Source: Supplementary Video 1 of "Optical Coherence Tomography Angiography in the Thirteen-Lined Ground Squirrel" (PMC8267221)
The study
The authors image retinal blood vessels of living thirteen-lined ground squirrels across the hibernation cycle with two OCT-angiography (OCT-A) devices, which detect vessels from signal changes between repeated scans, and test how they perform when heart rate and blood flow are naturally altered.

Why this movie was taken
To look directly at individual blood cells in the capillaries of one torpid animal (186302, isoflurane anaesthesia), using an adaptive optics scanning light ophthalmoscope focused on the middle capillary plexus. It is a single greyscale panel of confocal reflectance at 790 nm; no dye or label is used, and brightness is reflected light. The paper uses such videos to track individual blood cells (presumably erythrocytes, from their size). Frames were registered to remove eye motion. Acquisition was 16.6 frames per second (about 0.06 s per frame); the printed clock runs from 0.00 to 5.94 s. Scale bar 35 µm. The caption text below the image is part of the file, not of the retina.

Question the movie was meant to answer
How do individual blood cells move through the capillaries of this plexus during torpor, and how does this compare from one capillary to another?

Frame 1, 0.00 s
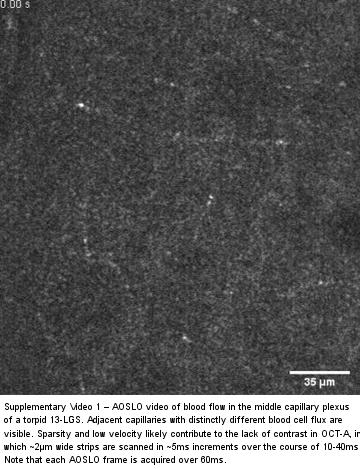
This is the middle capillary plexus of a living ground squirrel's retina, a bed of fine vessels within the inner retina that supplies oxygen and glucose to nearby neurons. Capillaries here are about as narrow as a blood cell, so erythrocytes normally pass in single file, driven by arterial pressure and divided unevenly at each branch. In torpor, known from other work, heart rate falls from hundreds of beats per minute to a few, and body temperature and metabolic demand drop with it. The movie asks how cells then travel, and whether neighbouring capillaries share them equally.

At the start, the plexus appears sparsely filled. Only a dozen or so compact reflectors stand out across roughly 210 µm of retina, probably single erythrocytes scattering the 790 nm light. Some fall into rows that suggest capillary paths: one nearly straight and about 60 µm long, another bending. Elsewhere two reflectors sit only about 4 µm apart, perhaps cells following each other closely, or two glints from one cell. The vessel walls and plasma give almost no contrast, so the cells themselves must reveal the network. One frame cannot show flow, and some spots could be fixed reflectors in wall or tissue; displacement will tell.

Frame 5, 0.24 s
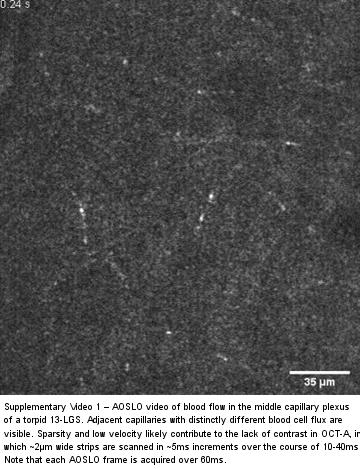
Blood is moving through this plexus in torpor, but unevenly, with capillaries about 50 µm apart apparently carrying cells at very different rates. In the oblique capillary near the centre, the closely spaced pair leaves its starting position within one frame, and reflectors then appear and vanish along the same line. The best frame-to-frame matches all step toward the vessel's upper end, by roughly 17–21 µm, about 0.3 mm/s, though similar-looking cells could be mismatched. Those present at 0.24 s are probably new cells.

The bright reflector on the straight path advances only about 4 µm, then almost holds its place, and another bright reflector far to its left creeps about 7 µm. These are probably cells under little driving pressure or squeezing through narrow segments. The reflector at the straight row's other end never moves, so it is probably wall or tissue rather than an erythrocyte. Such contrasts probably reflect unequal resistance and pressure drop among branches, but a quarter of a second is too short to judge cell flux or any heartbeat-driven change.

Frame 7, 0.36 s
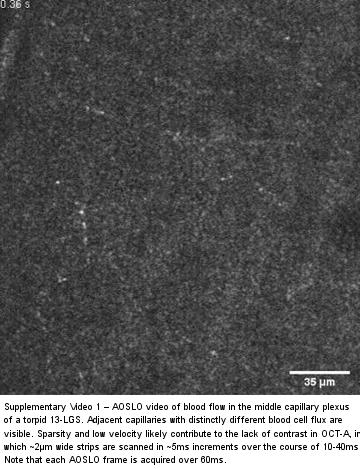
Cells in this plexus do not arrive as a steady stream, and the central oblique capillary now shows the gaps. Its reflectors of 0.24 s are nearly gone by 0.30 s, when a new one sits close to the vessel's lower end. By 0.36 s most of that stretch is empty, with a faint reflector about 16 µm above that entry position and two weak ones near the upper end. If these are the same cells one step on, blood enters this capillary from below and leaves over its upper bend, at about 0.25–0.3 mm/s as before.

At the lower end of the left-hand row, streaked signal briefly traces an arch, revealing a connecting capillary; cells may be crossing it toward its left limb. Within the row, brightness shifts among recurring positions, so flow there remains uncertain.

The bright reflector on the straight path fades, leaving only weak signal 1–2 µm farther on. That favours a very slow cell that turned or left focus over a permanent wall scatterer. The reflector at that path's other end persists.

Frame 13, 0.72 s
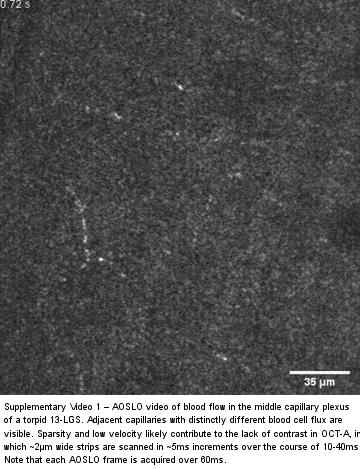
Individual cells now show how differently neighbouring capillaries carry blood in torpor. In the upper part of the plexus, a bright cell comes into view at 0.48 s and advances about 4 µm per frame in one direction, roughly 0.07 mm/s. About 40 µm away, a reflector holds still until 0.54 s; one then appears about 7 µm farther along and nearly stops again. If it is the same cell, it is moving in stop-and-go fashion, perhaps deforming through a narrow segment.

The left-hand row is never empty, and reflectors repeatedly occupy both limbs below it, so the earlier arch is probably a branch point, though the flow direction is unsettled. The central capillary refills from its lower end, and its clearest matches step about 15–20 µm per frame toward the bend, again 0.25–0.3 mm/s, before it fades to faint spots. Cells therefore travel about four times faster there than in the upper capillary, so local resistance and branching probably set each vessel's own speed, whether or not the vessels share a pulse.

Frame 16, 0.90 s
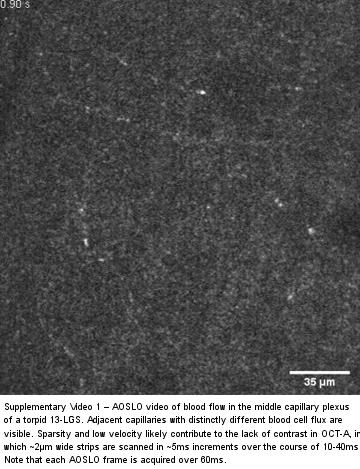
Slow, nearly constant transport in the upper plexus continues beside much faster renewal elsewhere. The upper cell keeps advancing, about 13 µm in 0.18 s or 0.07 mm/s, although it is faint at 0.78 s. Some 55 µm ahead, another reflector moves the same way by about 5 µm per frame, so the two are probably widely spaced cells in one capillary. Nearby, the stop-and-go cell dims and gains only 4–5 µm.

In the left-hand row, a near-continuous file breaks into beads about 8 µm apart, then two remain bright. Their positions recur, but in a closely spaced file one cell may simply have replaced another between frames, so neither speed nor a stall can be read from them. A reflector beside the branch fades and returns in place, favouring a fixed scatterer or repeated passage.

Near the lower edge, a cell apparently moves about 8–10 µm in one frame, then disappears. Bright reflectors newly evident at the right lie on a path descending from the far side of the central capillary's bend. One of them probably moved 15 µm since the preceding frame, so that path may be the central capillary's continuation.

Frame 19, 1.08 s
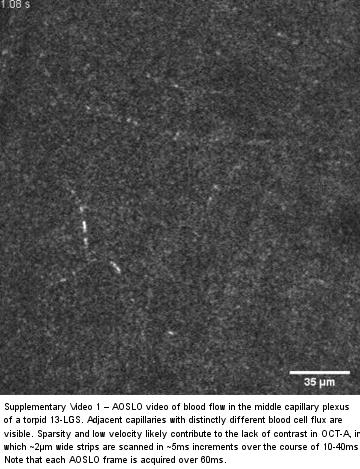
The left-hand capillary system refills, and cells now occupy all three arms of its branch, supporting the branch-point reading. At 0.96 s, reflectors continue from the row into the right limb while others lie in the left limb. Both limbs then change, and by 1.08 s the row and right limb are bright again. A close pair beyond the row's upper end at 1.02 s, followed by spots along the curve into it, suggests cells feeding down toward the branch, though matches remain ambiguous.

The central capillary also refills after a nearly empty moment. A file near its lower end at 1.02 s is followed at 1.08 s by reflectors about 17 µm nearer the bend, the same direction and speed as before. The right-hand reflectors leave within one frame, with a fainter spot about 9 µm farther down their path, as moving cells would.

Near the lower edge, a cell apparently steps about 9 µm (0.15 mm/s) and another appears at its starting place, favouring successive erythrocytes. The upper cell fades while new reflectors appear along its path. The reflector at an end of the straight path stays fixed, probably in wall or tissue. The moments of filling differ from capillary to capillary.

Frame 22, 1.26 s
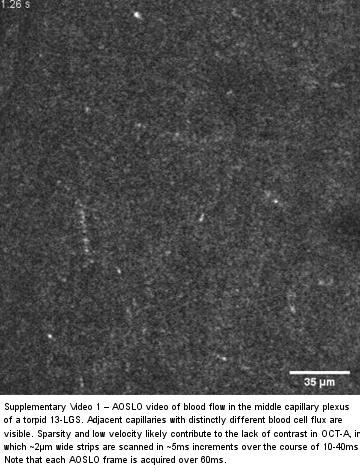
Cells reach the two daughter limbs of the left-hand branch unevenly from frame to frame, as expected when a single file is divided cell by cell. At 1.14 s the right limb is empty while reflectors at the junction and in the left limb remain; by 1.20 s the right limb has signal again and the left limb is faint. With so few cells present, this need not mean that plasma flow itself switched. The parent row breaks into weak beads about 5–6 µm apart by 1.26 s, consistent with a single file of cells, though their recurring positions still hide direction.

The lower-edge reflector takes another 9 µm step, then, if correctly matched, reappears about 26 µm farther on after an unseen frame. That onward path favours travelling erythrocytes over flickering scatterers, at roughly 0.15–0.2 mm/s. The central capillary empties at 1.20 s, then carries one reflector.

Along the straight path, three reflectors nearly hold their places. One lies at the leading end of a slow creep followed since about 0.66 s, so it is probably the stop-and-go cell; the others may be fixed scatterers.

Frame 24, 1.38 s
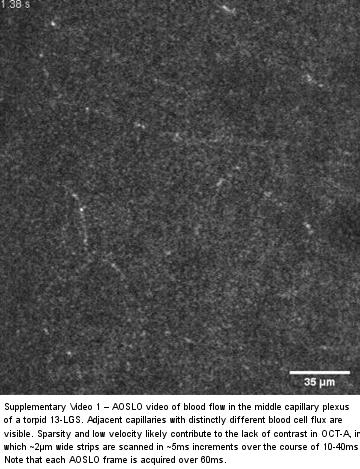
The left-hand capillary probably still feeds cells down toward its branch, but they cannot be followed one by one there. A reflector on the curve above the row shifts about 7 µm toward it between 1.32 and 1.38 s, and signal beside the junction gives way to reflectors roughly 11 µm farther along the right limb, while the left limb dims. Fresh cells in a closely spaced file would look the same, so these shifts give no reliable speed. The row's brightest reflector stays put during that step, so it probably marks a site where successive cells scatter strongly, or a slowed cell.

The central capillary's lone cell is gone by 1.32 s. At 1.38 s a reflector lies about 24 µm nearer the bend, about 0.2 mm/s if it is that cell, and the stretch behind it is nearly empty. On the descending path beyond the bend, a reflector advances a similar 23 µm over the same two frames, supporting one continuous capillary.

A bright elongated reflector near the lower edge lasts only one frame. The three straight-path reflectors persist, the middle one probably a slow cell pausing.

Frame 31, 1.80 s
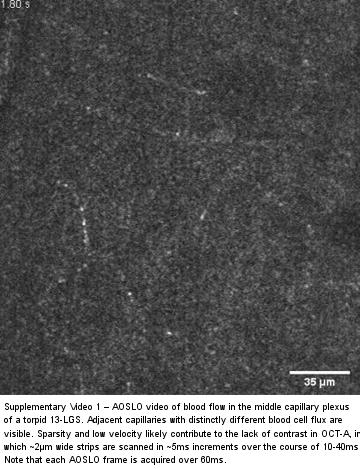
The left-hand branch distributes cells from its parent row into both daughter limbs, in no fixed order. Reflectors lie in the right limb at 1.44 s, mainly at the junction and in the left limb by 1.56 s, then in the right limb again at 1.74 s. A bright pair there is replaced by one reflector about 14 µm farther along at 1.80 s, though this may be another cell. The left limb then carries signal again, so the right limb's advantage is not constant.

The central capillary now gives its clearest passage. Cells near its lower end at 1.56 s appear successively 12–15 µm higher until they reach the bend at 1.74 s, about 0.22 mm/s, and new cells enter behind them.

Near the lower edge, reflectors repeatedly appear at one entry site and progress the same way, strengthening the case for successive cells. Faint spots between this path and the right limb hint that they are continuous. On the straight path, the middle reflector leaves its pause and lies about 9 µm farther on at 1.80 s, showing it to be a slow cell; its two neighbours persist as candidate fixed scatterers. Two cells about 32 µm apart occupy the upper capillary at 1.80 s.

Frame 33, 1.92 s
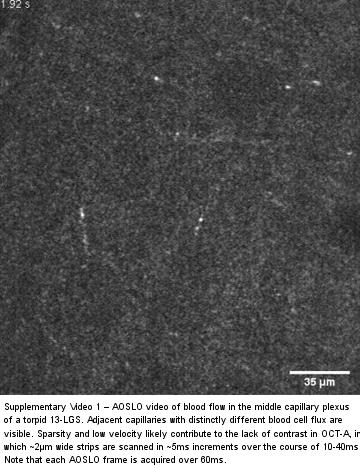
Both daughter limbs of the left-hand branch run short at once, although the parent row stays filled. The left limb is nearly empty by 1.86 s, and the right limb thins to a weak streak and then darkens by 1.92 s, while the row keeps a bright bead near its top and a fainter tail. A gap in the single file passing the junction is a likely cause, though cells may also have left focus.

The central capillary passes one cell on and receives the next. Its reflector of 1.80 s lies about 16 µm nearer the bend at 1.86 s (0.27 mm/s), then leaves, and by 1.92 s a new file of two or three cells about 4–5 µm apart has entered lower down.

In the upper capillary, a cell advances only 4–5 µm over 0.12 s, about 0.04 mm/s, slower than the first cell there. Farther right, two reflectors are present at 1.86 s; one stays put while another appears 14 µm nearer to it. These lie where the slow upper capillary seems to meet a faster one from above, so a fresh cell has probably replaced one that moved on.

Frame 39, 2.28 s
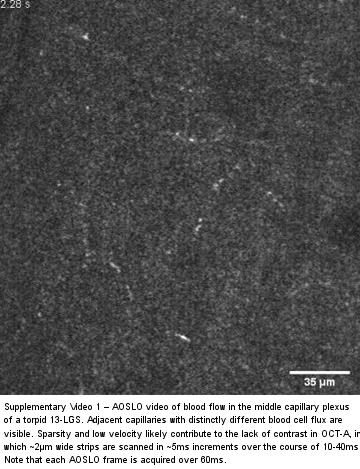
The left-hand capillary sends cells from its row into the right limb, and one pair now makes the direction clear. The parent row refills at 1.98 s, and one frame later the right limb lights up just past the junction. After a nearly empty moment, two bright beads about 13 µm apart sit in the row at 2.22 s; at 2.28 s the row is dim and two elongated reflectors with similar spacing lie in the right limb. If they are the same pair, it moved about 40 µm in one frame, roughly 0.65 mm/s.

Near the lower edge, one reflector may cover 23 µm in 0.12 s (0.19 mm/s), matching earlier steps; a bright one is back at the entry site at 2.28 s.

In the central capillary, matches give about 9–15 µm per frame toward the bend, near 0.2 mm/s, somewhat slower than in the first frames. A pair recurs at nearly the same spot, probably successive cells where scattering into focus is strongest. On the straight path, a bright reflector appears 9 µm beyond the persistent one; it lies at the front of the slow cell's path, so that cell has probably crept past a fixed scatterer.

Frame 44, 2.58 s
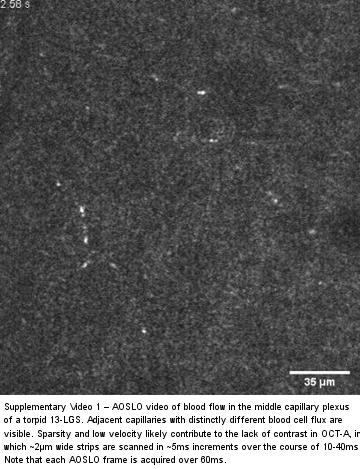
The left-hand capillary delivers more cells, and its branch feeds both daughter limbs at once. A bright cell entering the row at 2.34 s can probably be followed past the junction at 2.40 s and far down the right limb by 2.52 s. Its steps of about 25–32 µm per frame mean 0.4–0.5 mm/s. Both limbs carry a reflector at 2.58 s, with fresh cells behind.

A reflector now lies between the right limb and the lower-edge entry site, on a trail of faint spots, strengthening the case that they are one capillary. The bright cell from that site apparently covers 25 µm by 2.40 s and 17 µm in the next frame (0.2–0.28 mm/s), so cells may be slower beyond the limb.

In the upper plexus, one cell creeps about 12 µm in 0.30 s (0.04 mm/s), and the slow cell on the straight path gains a similar distance beyond the fixed scatterer. Meanwhile the central capillary passes its last cells over the bend and drains to almost nothing. Such differences show that local resistance and branching set each vessel's speed; they do not exclude a shared driving pressure.

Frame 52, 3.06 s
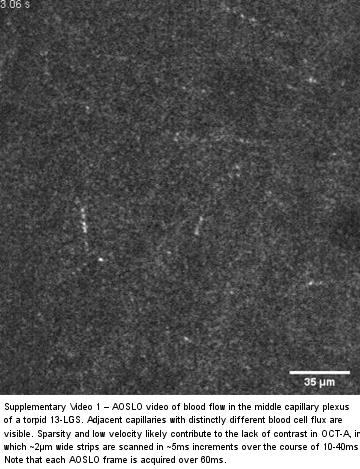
The left-hand capillary passes more cells, runs short, and refills, sending most visible cells into the right daughter limb. The left limb loses its bright reflector by 2.64 s and afterwards shows only faint signal. One cell probably runs from the junction end of the row at 2.88 s down the whole right limb by 3.06 s, in steps of about 23–35 µm (roughly 0.5 mm/s). By 3.06 s the row again holds a file of beads roughly 4 µm apart.

Cells on the lower-edge path keep slower speeds, with matches of 26 µm in 0.12 s and later 11 µm in one frame (about 0.2 mm/s). The upper capillary creeps, roughly 17–20 µm in 0.48 s (0.04 mm/s), in at least two cells alike. A capillary from the upper right carries cells toward its far end more quickly; one steps about 6 µm per frame from 2.76 to 2.94 s (0.1 mm/s).

The central capillary receives separate arrivals at 2.82 and 3.06 s. The first can be followed up to the bend by 3.06 s at about 6–12 µm per frame (0.1–0.2 mm/s), slower than cells there at the start.

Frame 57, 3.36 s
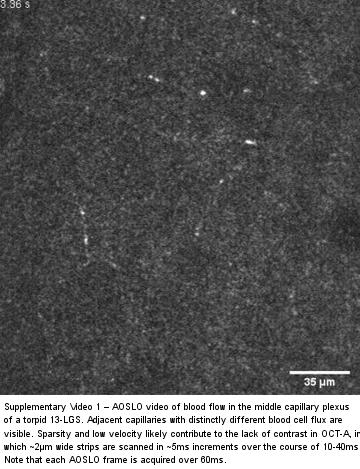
The whole visible column of the upper capillary now stops together. One cell, advancing about 4 µm per frame until 3.18 s, halts within the next frames, and by 3.30 s three reflectors spaced about 28 µm apart all hold their places. Simultaneous arrest of widely separated cells is unlikely to be three separate narrow segments; the pressure drop along that capillary has probably vanished, or something has blocked it upstream or downstream. In the straight capillary about 45 µm away, the slow cell also nearly stops, gaining under 1 µm from 3.12 to 3.36 s after covering about 7 µm in the preceding 0.12 s.

Blood has not stopped elsewhere. The left-hand row sends cells into both daughter limbs, and by 3.24 s the arch is lit on both sides; right-limb matches of about 25–29 µm per frame give roughly 0.4–0.5 mm/s. Reflectors beyond that limb at 3.12 and 3.30 s lie on the way to the lower-edge entry site, which refills at 3.30 s, further supporting one continuous capillary. The central capillary empties and refills twice. The arrest therefore concerns the slowest vessels, where driving pressure is presumably smallest.

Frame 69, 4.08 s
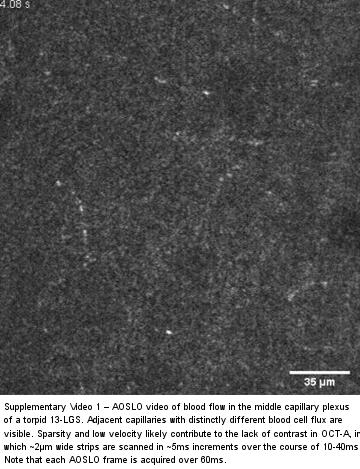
The arrest of the upper capillary lasts until about 4.02 s and then ends along the whole column at once. Its three reflectors, 28 µm apart, shift no more than about 2 µm from 3.36 to 4.02 s; at 4.08 s all three move forward by 2–5 µm. A common stop and a common restart point to a change in pressure or a blockage affecting the entire capillary, rather than cells lodged one by one. The slow cell in the straight capillary creeps only about 5 µm over the same 0.72 s and fades from 3.72 s, so both slow vessels share this low-flow spell.

Faster vessels keep moving. The left-hand row and both limbs carry signal at 3.48 s, the limbs are nearly empty by 3.84 s, and both light up beside the junction at 3.96 s; by 4.08 s a chain of beads runs from the curve into the row. In the central capillary, a file entering at 3.96 s has climbed to the bend by 4.08 s, at about 0.15–0.2 mm/s.

Toward the lower right, recurring reflectors trace an arc about 23 µm long, probably another intermittently supplied capillary.

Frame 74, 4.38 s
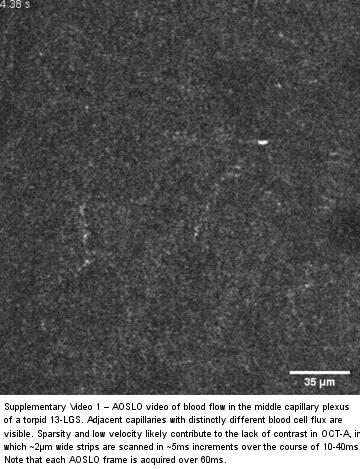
The upper capillary's column is moving again, which shows that its reflectors were halted cells rather than permanent scatterers. The leading cell advances about 16 µm from 4.08 to 4.38 s and the two behind it about the same, close to 0.05 mm/s, while dimming as they leave the places where they had stood out. In the straight capillary about 40 µm away, the slow cell brightens from 4.14 s, shows a close pair at 4.26 s, then an elongated reflector. It creeps only about 3 µm in this time, so it has recovered less; a cell turning to scatter more light would explain the change in shape.

At the left-hand junction, cells enter the right limb at 4.14 s; thereafter that limb is nearly dark and signal lies mainly at the junction and in the left limb, while the parent row stays supplied. The lower-edge cell repeats its roughly 10 µm step, then disappears, and its entry site stays empty, as a shortage in the right limb would predict. Meanwhile the central capillary refills repeatedly, ending with a faint file spanning nearly 50 µm.

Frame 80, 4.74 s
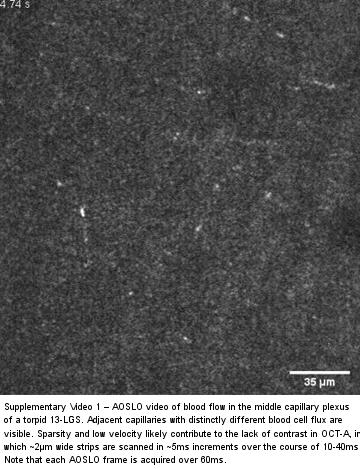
Cells can be followed in short stages along most of the route from the left-hand branch to the lower edge, the strongest support so far for one continuous capillary. Three bright beads in the parent row at 4.44 s are followed at 4.50 s by cells at the junction and start of the right limb. Farther along, probable matches cover about 23 µm by 4.56 s and, in a later cell, 19–20 µm by 4.74 s (0.3–0.4 mm/s). The entry site refills at 4.68 s, and its cell makes the familiar 11 µm step (0.18 mm/s), so cells slow there. The left limb carries little.

The upper capillary slows as a column again: its leading cell stays within about 1 µm from 4.50 to 4.68 s, and those behind it barely advance. In the straight capillary, the elongated slow cell creeps about 3 µm, dims from 4.56 s, and faint signal then lies about 4 µm farther along, so it has probably moved on.

The central capillary refills, and its cells now climb about 8–13 µm per frame (near 0.17 mm/s), about half their initial speed. A file of cells appears in a far upper-right capillary.

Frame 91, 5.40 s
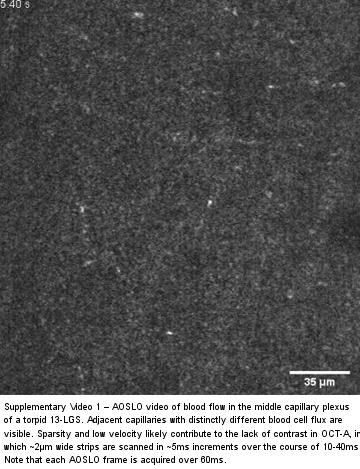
The left-hand row runs low and then sends cells down both daughter limbs. It is nearly dark at 4.86 s and holds two bright beads by 5.04 s, with both limbs dark. At 5.10 s a pair with similar spacing lies in the right limb and bright reflectors mark the junction and left limb. By 5.16 s the right-limb pair is about 25 µm farther down, 0.4 mm/s if it is the same. At 5.28 s those positions are lit again, so cells may scatter strongly there. Beyond the right limb, an elongated reflector at 5.16 s lies on a second path running down from the limb's end, so that limb probably divides too. The lower-edge entry site refills at 5.40 s.

In the upper capillary, a following cell waits through 4.92 s where its predecessor had halted, then advances about 10 µm by 5.40 s (0.02 mm/s), as the cell ahead also moves on. The column is thus creeping, not empty.

The central capillary stays nearly empty from 4.98 to 5.28 s, then a cell enters. Such gaps reflect when single cells arrive in each vessel, so they neither show nor exclude a shared pulse.

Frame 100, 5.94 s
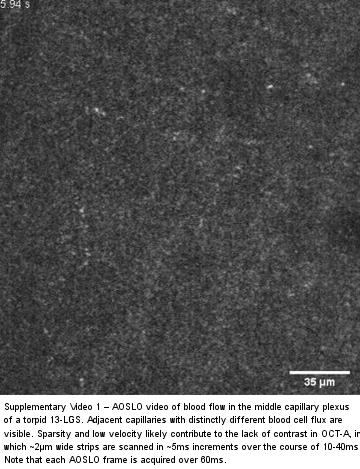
Most capillaries are now flowing more slowly than at the start, and the upper one stops again. Its two visible cells, about 30 µm apart, hold their places from about 5.46 to 5.94 s, a second arrest of the whole column. In the straight capillary, a newly entering cell creeps only about 2–3 µm from 5.52 to 5.94 s, and the earlier slow cell ahead of it about 7 µm.

The left-hand branch still delivers cells. A bright cell at the junction at 5.52 s is followed at 5.58 s by an elongated reflector about 38 µm away beyond the left limb, revealing its likely continuation, though a match at 0.64 mm/s is uncertain. Both limbs carry signal at 5.76 s. The lower-edge cell probably covers 27 µm in 0.12 s (0.22 mm/s), as before. The central capillary empties, gains a file at 5.88 s and fades.

Over six seconds, cells in the central capillary have slowed gradually from about 0.3 to 0.15 mm/s, and those in the upper-right capillary from about 0.15 to 0.09 mm/s. A parallel decline suggests falling driving pressure, perhaps the long diastole of a torpid heart, on which local resistance and branching impose very different speeds.

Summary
Capillaries of the middle plexus carry blood cells, probably erythrocytes, in single file, and each vessel keeps its own speed. The left-hand row feeds a branch whose limbs carried the fastest cells, about 0.4–0.65 mm/s where matches are good (2.22–2.52, 2.88–3.06, 5.04–5.16 s). The right limb apparently divides again, and cells slow to about 0.2 mm/s on the lower-edge path. In the central capillary, cells rose from the lower end, passed over the bend and descended on its far side. The upper capillary was several-fold slower, about 0.07 mm/s at first, and its whole column halted from about 3.2 to 4.0 s, restarted together, and halted again after about 5.4 s. The straight capillary carried probably one cell across most of the field in six seconds, about 0.02 mm/s. Unequal resistance and branching probably explain these differences; neither pressure nor diameter was measured.

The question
The movie answers largely. Cells move continuously in most capillaries, with speeds spanning more than tenfold between neighbours less than 100 µm apart. Supply is sparse and irregular: filling of the left-hand row, its limbs and the central capillary changes almost independently from frame to frame, so it reflects single arrivals rather than resolved bursts. Speeds are firm where cells move less than their spacing (upper and straight capillaries) and good where the same step recurs (central and lower-edge paths), but uncertain in the left-hand row, where cells are replaced between frames. Flow also changed with time: central cells slowed from about 0.3 to 0.15 mm/s and upper-right cells from about 0.15 to 0.09 mm/s, while the lower-edge path showed no clear change. Without an active animal for comparison, torpor cannot be identified as the cause.

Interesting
First, several capillaries slowed gradually together. In torpid ground squirrels the heart beats only 3–10 times per minute [PMC3534659], so six seconds may fall within one long diastole, with pressure running off; capillary flow is pulsatile in mouse retina [PMC6516827]. Confidence is high for the slowing, low to moderate for the cause, since anaesthesia or vessel tone could also drift. Minutes-long recording with simultaneous ECG would test it.

Second, three cells 28 µm apart in the upper capillary stopped and restarted together (3.2–4.1 s) while the straight capillary nearly stopped and faster vessels kept flowing. A small pressure difference may have vanished where the upper capillary meets a faster one, or a leukocyte may have blocked it out of view. Confidence is high for the shared arrest, low for the mechanism. Leukocyte labels, a wider field and a pressure or ECG trace would separate these.

Third, cells at the left-hand branch entered the right or left limb in no detectable alternation. Chance allocation of single cells may suffice, without switching of plasma flow. Confidence is moderate. Faster imaging with labelled erythrocytes and plasma could test whether one cell's entry diverts the next.

